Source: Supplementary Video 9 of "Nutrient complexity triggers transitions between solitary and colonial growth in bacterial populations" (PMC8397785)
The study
The authors grow the aquatic bacterium Caulobacter crescentus on either the polysaccharide xylan or its constituent monosaccharide xylose, and follow growth and behaviour of single cells in microfluidic chambers by time-lapse microscopy. Division gives a sessile stalked cell and a motile, flagellated swarmer cell.

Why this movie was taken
It belongs to the nutrient-switch experiments. Cells of strain CB15 in one representative chamber are fed first with xylan and then with xylose (0.05% in microfluidic experiments); the label at top left names the carbon source. Cells experience the new medium about 20 min after the switch. The single greyscale panel appears to be phase contrast (not stated for this file), with cells dark. Growth chambers are 60 × 60 × 0.56 µm, so cells grow as a monolayer; nutrients enter by diffusion from a flow channel. Images were taken every minute at 30 °C; the printed clock runs from 0 h to 24 h. No scale bar is visible in the first and last frames.

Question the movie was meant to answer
How are the cells arranged and how do they behave on each carbon source, and does anything change after the switch, and when?

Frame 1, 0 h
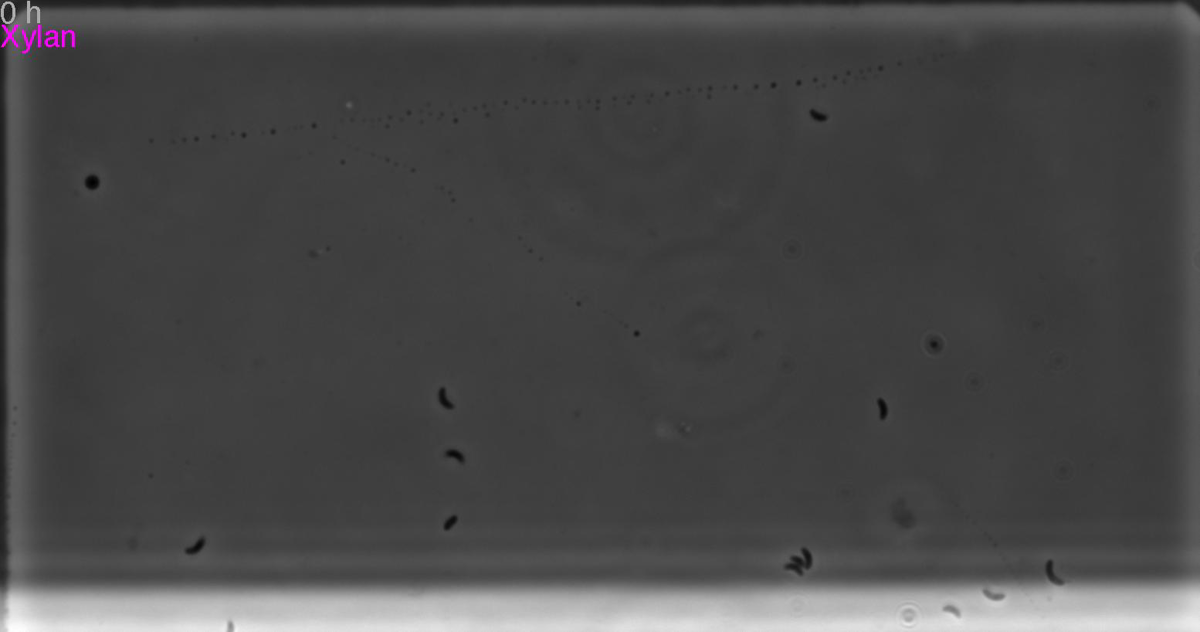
Caulobacter crescentus is starting out on xylan as a sparse founder population. About seven crescent-shaped cells sit alone, and only one tight cluster, of perhaps three cells, lies near the chamber's mouth, where nutrients diffuse in from the flow channel. The curvature is typical of the species, in which the filament crescentin bends the cell, but stalks and flagella are not resolved, so I cannot tell stalked cells from swarmers here.

Each division yields a stalked cell, which can stay anchored by its adhesive holdfast and divide again, and a flagellated swarmer, which must differentiate into a stalked cell before it replicates. Whether daughters stay or swim off therefore shapes the colony. Xylan is too large to import intact, so enzymes must first cut it into oligomers and xylose. If these fragments leak away, a lone cell loses part of its yield, while close neighbours could capture one another's products. Xylose is taken up directly, so crowding should bring mainly competition.

The experiment asks whether cells group on xylan and disperse on xylose. One still frame shows neither growth nor motility, and the single cluster may simply have been loaded that way, so this is the baseline for later frames.

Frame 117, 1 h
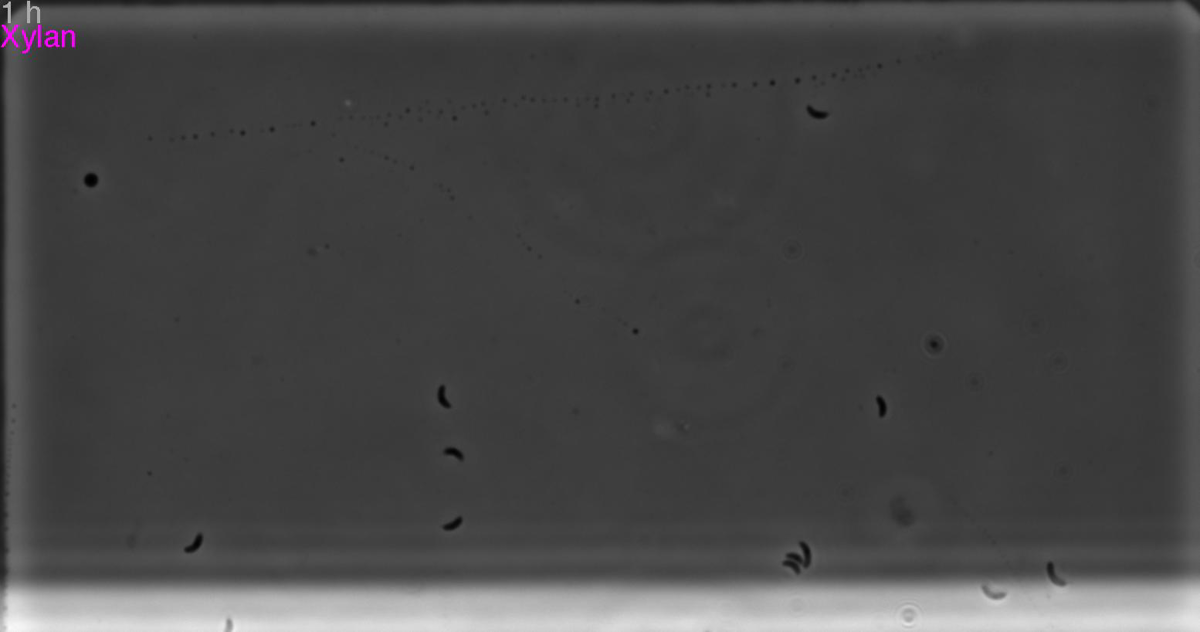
The Caulobacter founders remain resident and show no completed division on xylan. The isolated cells and the tight cluster keep their positions, with no gain in number within the chamber. The clock prints only whole hours; at about one image per minute this interval lasts nearly two hours.

Two cells have begun to grow, slowly at first. The cell deepest in the chamber becomes about a quarter longer. The lowest cell of the column of three lengthens gradually by about a fifth, and late in the interval it turns from a short rod into a crescent. The turn is probably a roll that shows its curvature in profile, while the gain in length is real growth. The other founders may still be adjusting to xylan, or may be limited by how slowly they obtain soluble sugars from it.

Staying put suggests holdfast attachment, but the shallow chamber could also pin cells. One cell in the flow channel disappeared, either swept off or swimming away. Nothing has joined the cluster, so it gives no evidence yet for active grouping.

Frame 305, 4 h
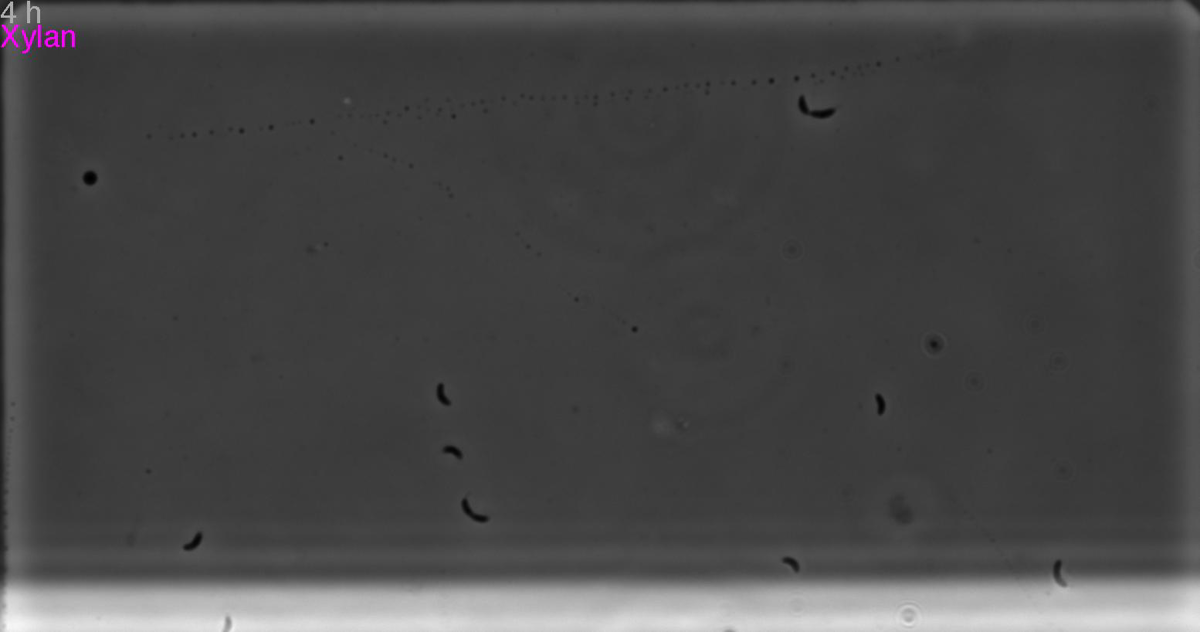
Growth on xylan is now clear in two Caulobacter cells inside the chamber and one in the flow channel, while the other founders barely change. The deepest cell lengthened steadily, doubling in a little under 3 h, and now bends sharply into two end-to-end rods. This is probably the chamber's first division, although the daughters still touch and may not be fully separated. The lowest cell of the column of three also elongated, more slowly, while swinging round as if pivoting on an attached pole.

Both growers in the chamber now carry a faint thread at one outer pole, probably a stalk, so they are sessile, replicating cells. No such thread shows on the non-growing neighbour in the column, so cell type or cell-cycle stage may help decide who grows. Because one grower lies deepest and another near the mouth, distance from the xylan supply alone cannot explain it. Enzyme output could differ too, but nothing here reports it.

The cluster at the mouth lost two of its three cells one after the other soon after 2 h, so those neighbours were not durably attached. The growing channel cell kinked at its middle, flipped round and left shortly after 4 h. Whether these cells swam or were swept away is unclear. The only new grouping comes from division, not from cells joining.

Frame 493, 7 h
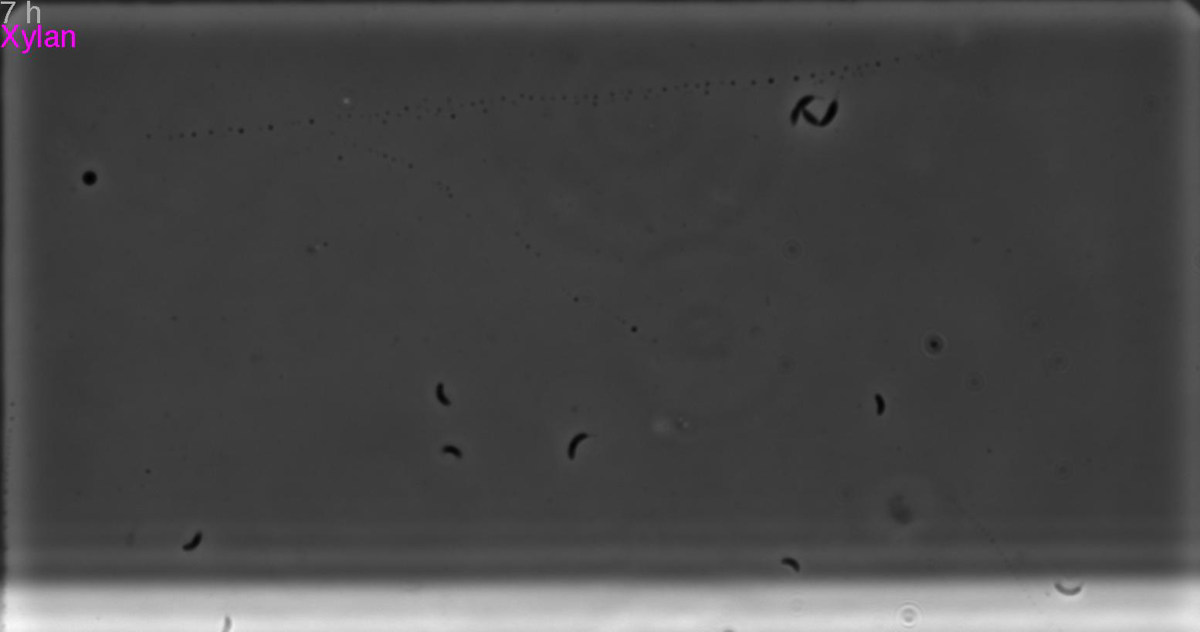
Caulobacter is forming its first small group on xylan through growth and division, with daughters staying together. The deepest pair lengthened and, between 6 and 7 h, opened into about three crossed crescents, supporting the earlier reading of a division there. Contact could let these siblings share soluble xylan fragments, but retention by holdfasts or the shallow chamber would look the same.

Elsewhere, the long crescent at the bottom of the column pinched at its middle and left soon after 5 h. Within about six minutes a cell half its size lay mid-chamber, with a faint thread, probably a stalk, at one pole. It is therefore most likely the stalked daughter, which came loose at division and settled again, although the move itself was not captured; its sibling is not seen. The departure weakens my suggestion of firm polar attachment. The resettled cell then lengthened steadily, doubling in about 4 h, while swinging about its threaded pole as if anchored there, so a solitary cell can grow on xylan.

The other chamber residents hardly changed, so growth remains very uneven. One cell at the mouth shifted into the channel edge around 6 h.

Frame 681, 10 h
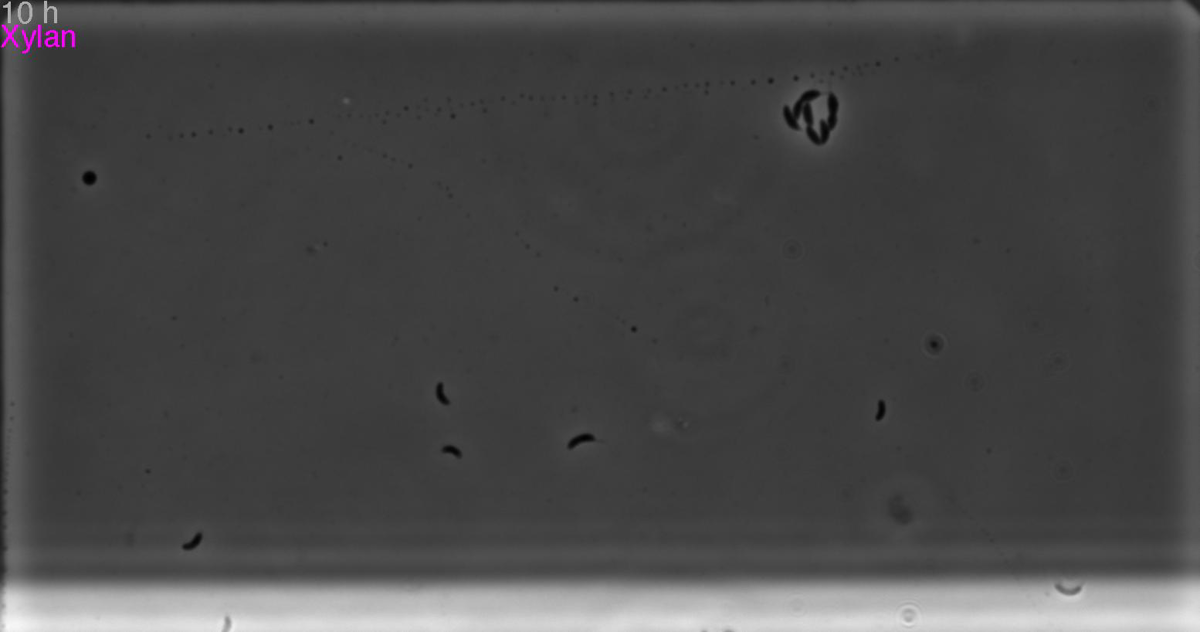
The deepest Caulobacter group keeps growing on xylan by division with retention. Its crossed crescents lengthened and subdivided at the lower corner, giving about six cells, two of them pinched and near division, packed around a small gap, at least double the count at 7 h. Cells appeared progressively within the group and none was seen arriving. Sharing of xylan fragments could favour this growth, but a vigorous founder lineage would look the same.

The solitary mid-chamber cell divided soon after 9 h and kept only one daughter. It had pinched at the middle; then the threaded half remained in place while the other half lay free a few cell lengths away with no visible thread, so it is probably the swarmer. Over about a quarter of an hour that daughter turned and shifted toward the mouth, with pauses, and was gone. The stalked sister began lengthening again. Being alone therefore does not prevent growth, but here it left no group.

In the same short period the cell at the mouth disappeared and the right-hand cell flipped its curvature, so a flow disturbance could have carried the loose daughter as well as swimming. The remaining founders scarcely grew.

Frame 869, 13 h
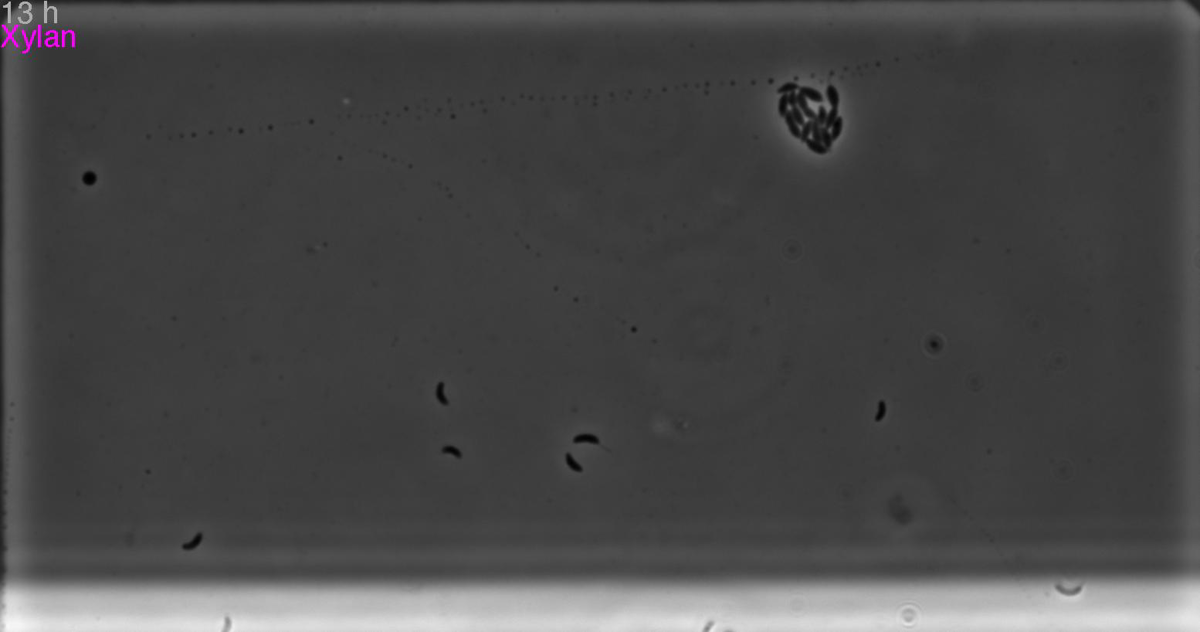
Caulobacter's deepest group has roughly doubled again on xylan, to about 15 cells, by dividing and keeping its daughters. Cells lengthened and subdivided along the left and lower sides and crowded into the central gap. No cell was seen joining, so this remains a clonal microcolony rather than an aggregate.

The solitary mid-chamber cell elongated, bent sharply at its middle by 12 h and had separated into two crescents by 13 h. This time both daughters remain beside each other. The upper daughter carries the thread, probably a stalk, that its mother bore, so it is the old stalked sibling. The other has not visibly swum away, though the shallow chamber could restrain it.

The solitary cell's cycle, about 4 h, is somewhat longer than the group's doubling time of about 3 h. Crowding need not explain the difference, because the deep founder already lengthened at the faster rate while it was alone; lineage or position could. The other four isolated founders barely changed, suggesting differences between cells, such as dormancy or enzyme output.

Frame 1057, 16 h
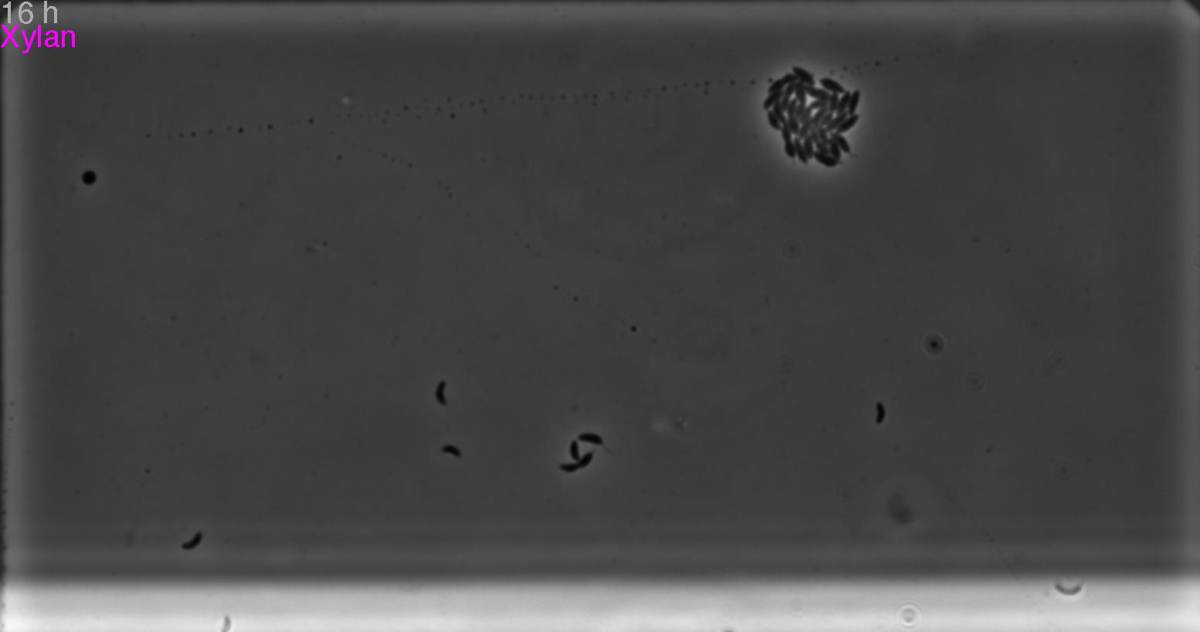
Caulobacter is now building a second small family on xylan while the deep microcolony roughly doubles again, to about 30 cells. The two mid-chamber sisters both lengthened, and by 16 h each had apparently divided, leaving four crescents curled together. The presumed swarmer sister therefore probably differentiated and divided without leaving. With both sisters dividing within about an hour of each other, any swarmer delay was short. This revises the 10 h picture: a solitary cell can found a group when its daughters stay.

The deep group spreads outward as a monolayer, with cells splaying at its rim and the central gap narrowing but not closing. Fine threads at its lower edge are probably stalks. Still no cell was seen joining.

Both families doubled in number in about 3 h, but the total size of the small family's cells rose by only about 60%, so it is still growing somewhat more slowly than the deep colony. Neither suffers an evident nutrient shortage. The four other isolated founders remain nearly unchanged; shared xylan fragments, if any, have not visibly rescued them.

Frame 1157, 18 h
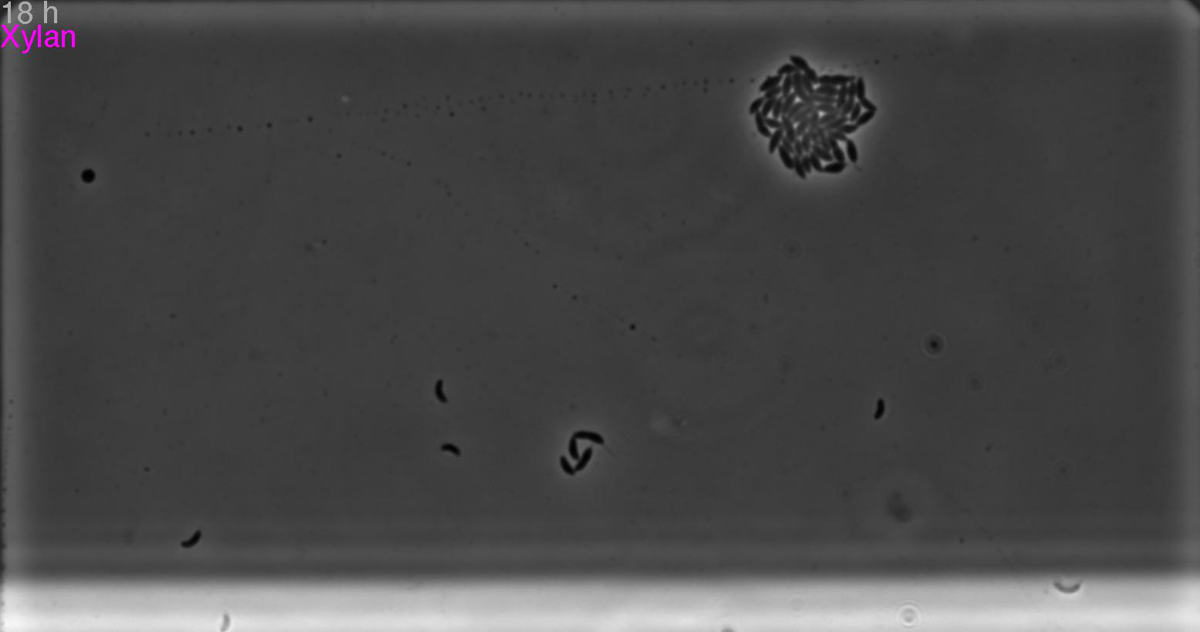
Caulobacter's deep microcolony is still growing exponentially on xylan and keeping its offspring. It spreads by roughly half in area, to perhaps 40 cells, in a little under two hours, which fits the earlier doubling time of about 3 h. Growth and division within the monolayer push neighbours outward, so rim cells swing to point away from the group on the right and lower edges, while interior cells close most of the central gap. One lower-right rim cell has a fine thread at its outward pole. If this is a stalk, that cell's holdfast end faces away from the group, so a shared central attachment cannot be holding every cell in place.

The four mid-chamber cells lengthen and curl more tightly, with the lowest pivoting upright, but show no clear new division.

No cell was seen leaving or joining either family. Any swarmers born here therefore have not visibly dispersed, though confinement could also retain them. The four isolated founders remain essentially unchanged.

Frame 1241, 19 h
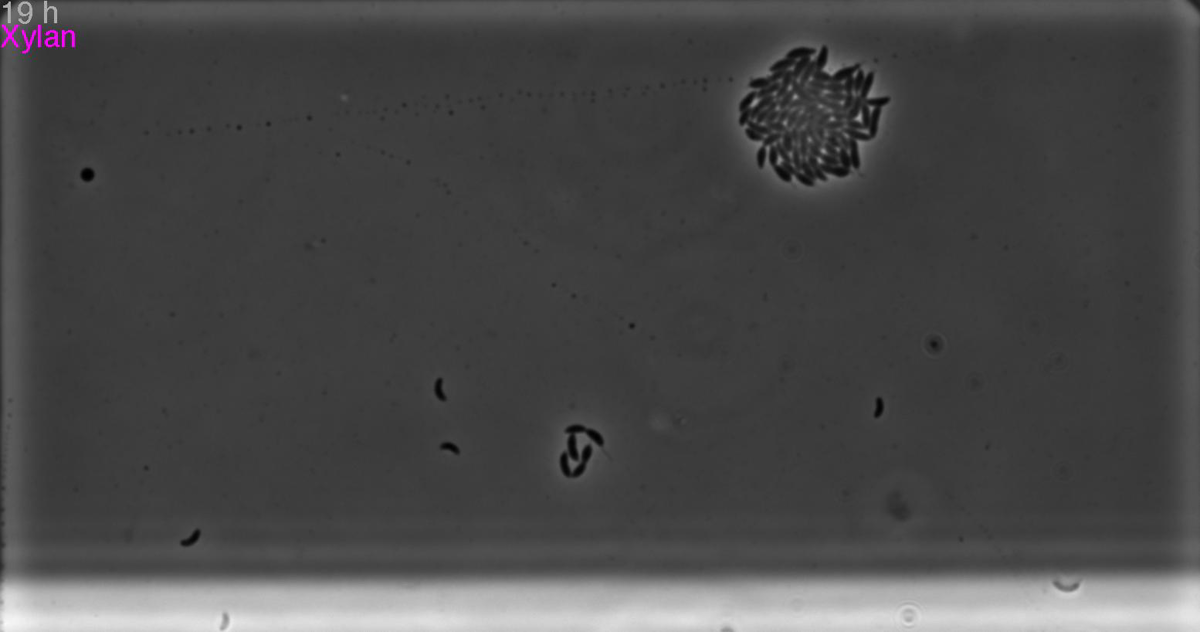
Caulobacter is still multiplying on xylan and retaining its offspring, so this is the large-colony baseline before the switch to xylose. The deep microcolony gains roughly a third in area in under an hour and a half, to perhaps 55 cells, close to its earlier doubling time of about 3 h. Interior cells fill most of the remaining central gap, while growth pressure probably pushes rim cells outward: a lower-left cell splays away, and two on the right swing apart, opening a small wedge. The group spreads from its edges without visibly shedding cells.

The mid-chamber family has begun its next round of division. Its long upper cell has split into two abutting cells, and the lower cells also appear to have divided, giving about six. A thread, probably a stalk, projects outward from the upper-right cell. These daughters also stay.

The four isolated founders remain unchanged, so neither xylan supply nor growing neighbours has roused them.

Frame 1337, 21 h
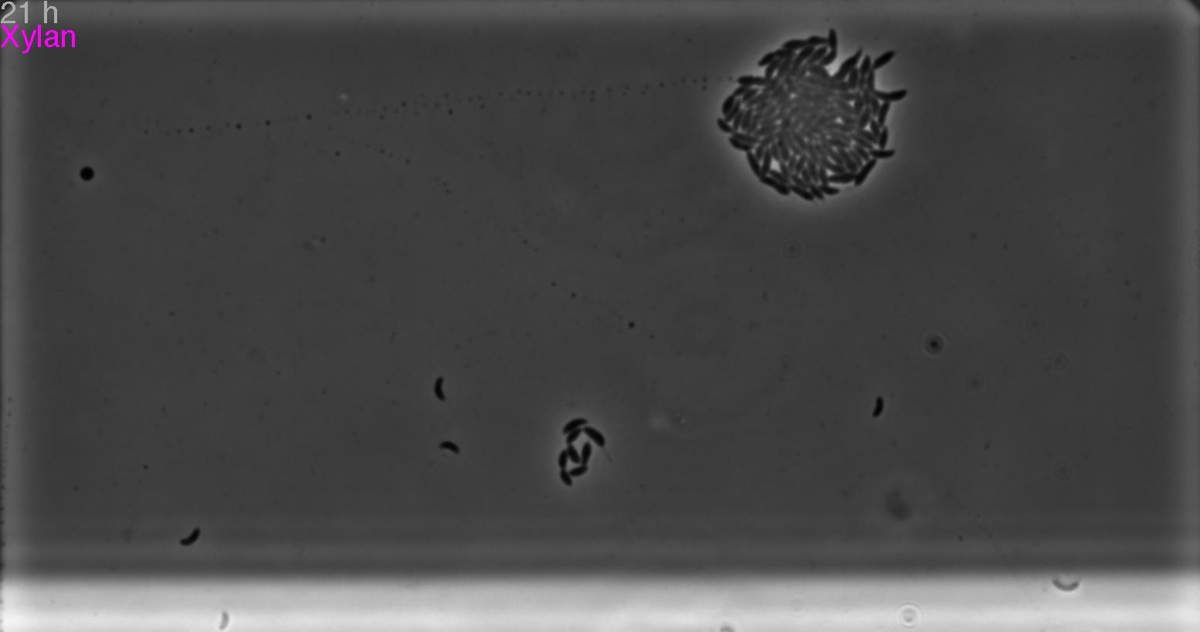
Caulobacter is still on xylan, and both families keep growing and holding their offspring. The deep microcolony expands steadily by roughly 35–40% in area, to perhaps 80 cells, so its doubling time remains a little over 3 h and xylan-derived sugar is not yet visibly limiting it. Its central cells look paler and less distinct, which phase-contrast shading in a dense group can cause, so this is not evidence of starvation.

Growth pressure probably drives the rearrangement at the rim. Cells on the upper right splay outward, one almost free of its neighbours, and a notch widens beside them. On the lower right, the cell bearing the thread swings from pointing outward to lying along the edge, so it is not rigidly held. No cell was seen swimming away.

The mid-chamber family now has about eight cells after its lower members lengthened and divided, completing roughly one doubling since 18 h. The four isolated founders remain unchanged, so growth depends on the lineage even as both families enlarge.

